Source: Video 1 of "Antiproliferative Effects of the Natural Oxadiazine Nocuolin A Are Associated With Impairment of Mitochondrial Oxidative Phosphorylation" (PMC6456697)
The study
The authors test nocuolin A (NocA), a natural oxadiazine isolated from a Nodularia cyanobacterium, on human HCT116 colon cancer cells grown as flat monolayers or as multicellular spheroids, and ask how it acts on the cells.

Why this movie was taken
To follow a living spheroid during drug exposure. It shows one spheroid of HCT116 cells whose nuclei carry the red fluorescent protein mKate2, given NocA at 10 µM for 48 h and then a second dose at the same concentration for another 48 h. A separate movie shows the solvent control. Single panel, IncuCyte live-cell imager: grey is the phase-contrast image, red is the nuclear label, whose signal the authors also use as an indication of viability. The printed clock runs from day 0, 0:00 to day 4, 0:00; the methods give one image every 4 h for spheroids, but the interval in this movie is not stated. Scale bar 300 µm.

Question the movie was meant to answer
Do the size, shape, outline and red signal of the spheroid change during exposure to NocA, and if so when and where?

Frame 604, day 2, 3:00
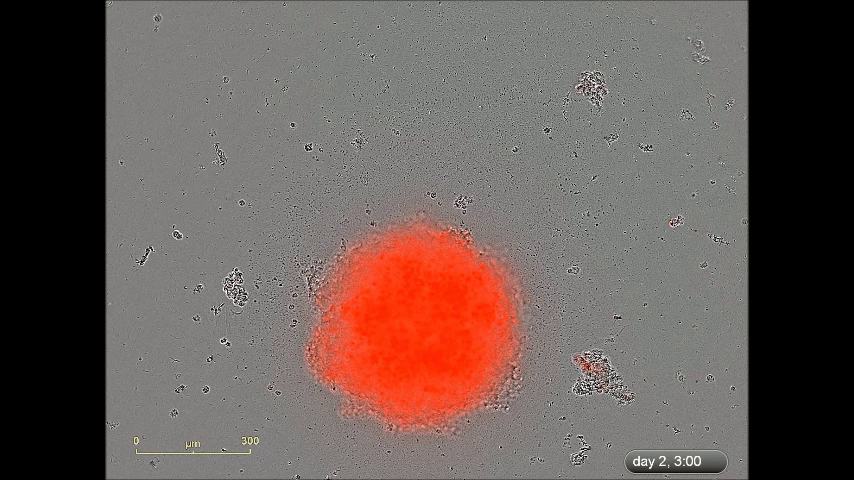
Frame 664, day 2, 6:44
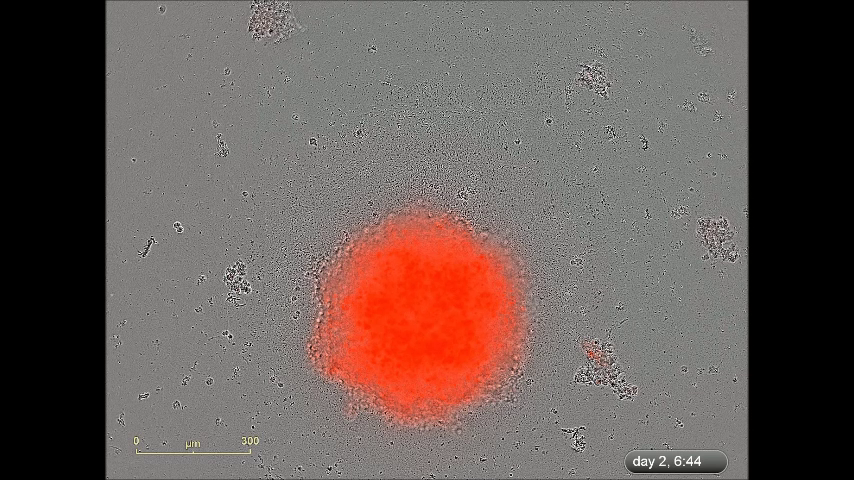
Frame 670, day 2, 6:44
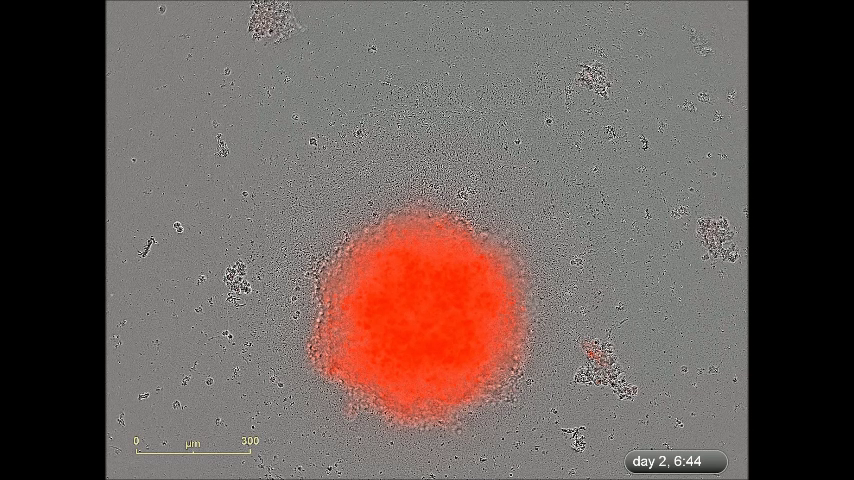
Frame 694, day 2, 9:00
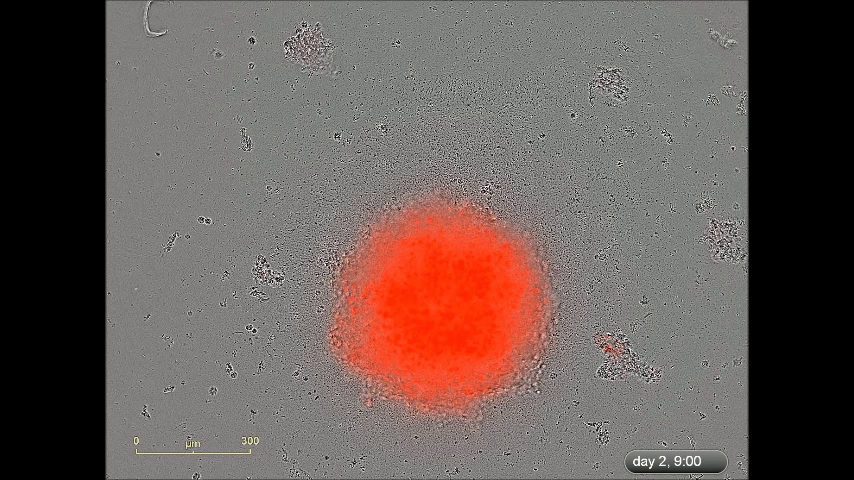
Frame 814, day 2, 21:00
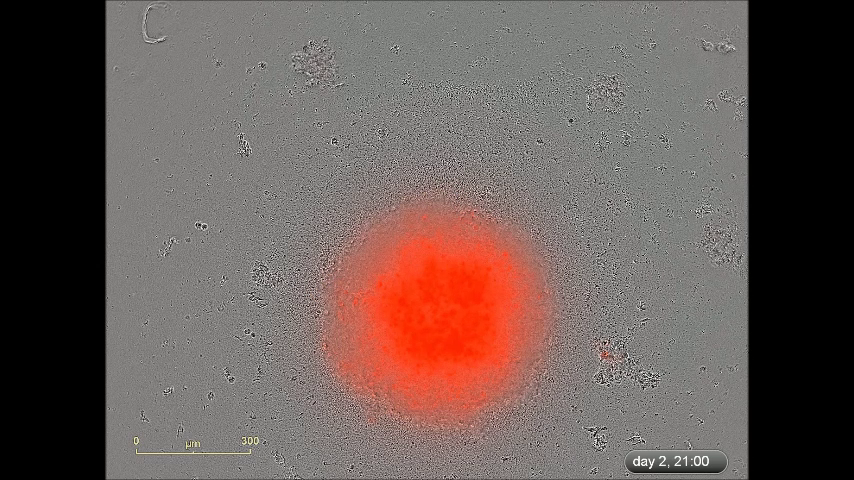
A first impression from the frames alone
An exposed remnant keeps some mKate2 through most of the second dose. Seen: the right-hand cluster carries a labelled end at day 2, 3:00 and still shows scattered label on day 3, although weaker and divided into several small spots from about 3:00. Its cells lie outside the spheroid, so most should be exposed to NocA. Inference: label surviving here for more than 40 h weakens the idea that poor penetration alone preserves mKate2 in the core. Either some exposed cells tolerate NocA, or dead cells can hold the protein for a day or more. The second possibility would make core label a poor measure of viability.

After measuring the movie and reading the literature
Red label lingers in loose cell remnants
One clump of cell debris lying outside the drug-treated spheroid kept about a fifth of its red nuclear label over the last 45 hours of the movie, but nothing in the movie tells whether the cells that stayed red were alive or dead.

The red nuclear protein in this spheroid is used as a sign of life. The first reader saw a loose cluster that stays partly red through the second NocA dose and asked what this says about the red core. The test that would answer it, a membrane or apoptosis dye, is not in the movie and could not be run, so live versus dead stays open.

The observation is confirmed for this 1 cluster. It appears with the medium change. Its corrected red falls from 16,953 at 51 h to 3,258 at 96 h, about 19 %, with matched empty positions giving almost nothing. It does not first divide on day 3: several spots are present at 57 h and mostly fade, leaving one. Of three spots followed, one drops sharply but incompletely between 69 and 72 h, and rises again late; two fade gradually.

Persistence is not general. The second free cluster, upper right, fades during the first dose and is undetectable by the end. Among 13 labelled tracks in the first dose, 4 lay clear of the spheroid, and 1, an isolated rounded body, kept flat red from 6 to 48 h. That body has no cover, so shelter is not always needed.

The control gives one instructive event: a free piece loses all red between 60 and 63 h while its remains persist. It suggests that leaking can empty a piece fast. But it is one event, its granular change is judged by eye, and the granular upper-right cluster in NocA held faint red that went slowly. I therefore no longer claim that burst cells generally lose label within 3 h.

My best reading, about 55 %, is condensed or unburst dead bodies losing protein over tens of hours in otherwise unlabelled debris. NocA does induce apoptosis, and GFP elsewhere did not separate live from apoptotic cells. Tolerant living cells (20 %) and slow retention in burst cells (15 %) remain. That these objects are dead is inferred, not seen.

For the core, the cluster shows neither good nor poor penetration; the core is saturated here. The reader's inference is thus partly supported: red is not proof of viability, but nor is it shown to be wrong.

The passages and figures I read of the paper do not discuss remnants; Supplementary Figure 4's plot could not be opened. The general caution is in print. What is left is a time scale from one cluster and one body, a modest reason to add a death dye.

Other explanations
(Exclusive shares as the main cause; best explanation 55 %.)
1. Remaining red cells are alive and tolerate NocA, about 20 %. For: flat label in 1 isolated body for 42 h; confluent hTERT-RPE-1 cells had IC50 above 10 µM (paper). Against: none of the loose pieces in NocA is seen to grow, while 1 free control piece went from 18,109 at 54 h to 47,601 at 96 h. Untested by dye.
2. Cells already burst keep mKate2 for a day or more, about 15 %. For: slow fading of both clusters, including granular material. Against: 1 control piece went from 6,094 to 0 between 60 and 63 h while its remains persisted. That is 1 event, without drug; its change to a granular look is by eye only, as the texture measure did not change (sd 48.6 to 43.5). None of the 3 spots in NocA lost everything in one interval.
3. A pocket in the clump shields cells, about 7 %. For: the last spot lies inside the clump outline. Against: 1 isolated body kept label without cover. Not excluded for the clump.
4. Spheroid glow, adsorbed label, drift, focus or bleaching, about 3 %. Against: matched positions empty, neighbouring debris unlabelled, isolated body flat for 42 h. Focus may affect the rate.
Late arrival: the cluster does enter this position at the medium change, but remains outside from 51 to 96 h, so it does not remove 45 h of exposure.

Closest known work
Nearest: PMC6100089 (opened in passages). GFP in A549 cells under NaF, cycloheximide or ochratoxin A: intensity not significantly different between live and apoptotic cells; loss attributed to leakage through the perforated membrane. Same caution; differs in protein, cells, drug and up to 24 h.
PMC12079514 (opened in passages): states that GFP signal can persist some time after death or fall in viable cells; spheroids, 5 h scale, drugs that disrupt the fluorophore.
PMC8795446 (opened in passages): IncuCyte spheroids, assumes dead cells lose RedTomato.
PMC6266784 (opened in passages): mKate2 (NucLight Red) spheroids with red core read as living, plus Cytotox Green for dead cells, the dye missing here.
PMC6456697 (source) and PMC10275358 opened. PMC5333925 (NocA apoptosis) abstract only.
Left as new: only the time scale in NocA-exposed HCT116-mKate2 remnants (1 cluster to 96 h, 1 body for 42 h).

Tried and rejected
Rejected: spheroid glow as source; label first splitting on day 3. Narrowed after checking: my earlier rule that bursting always empties the label within 3 h, since it rests on 1 control event and 0 of 3 spots in NocA behaved so. Corrected: growth of the control piece is counted from 54 h (18,109), because identity across the medium change is not proven. Not possible: tracing the cluster before 51 h; sizes in micrometres (scale-bar detection failed); core decline (saturated); Supp. Fig. 4. Tracking of the small control body beyond about 78 h slid into glow and was dropped. Drug-specific persistence: no basis with one spheroid each.

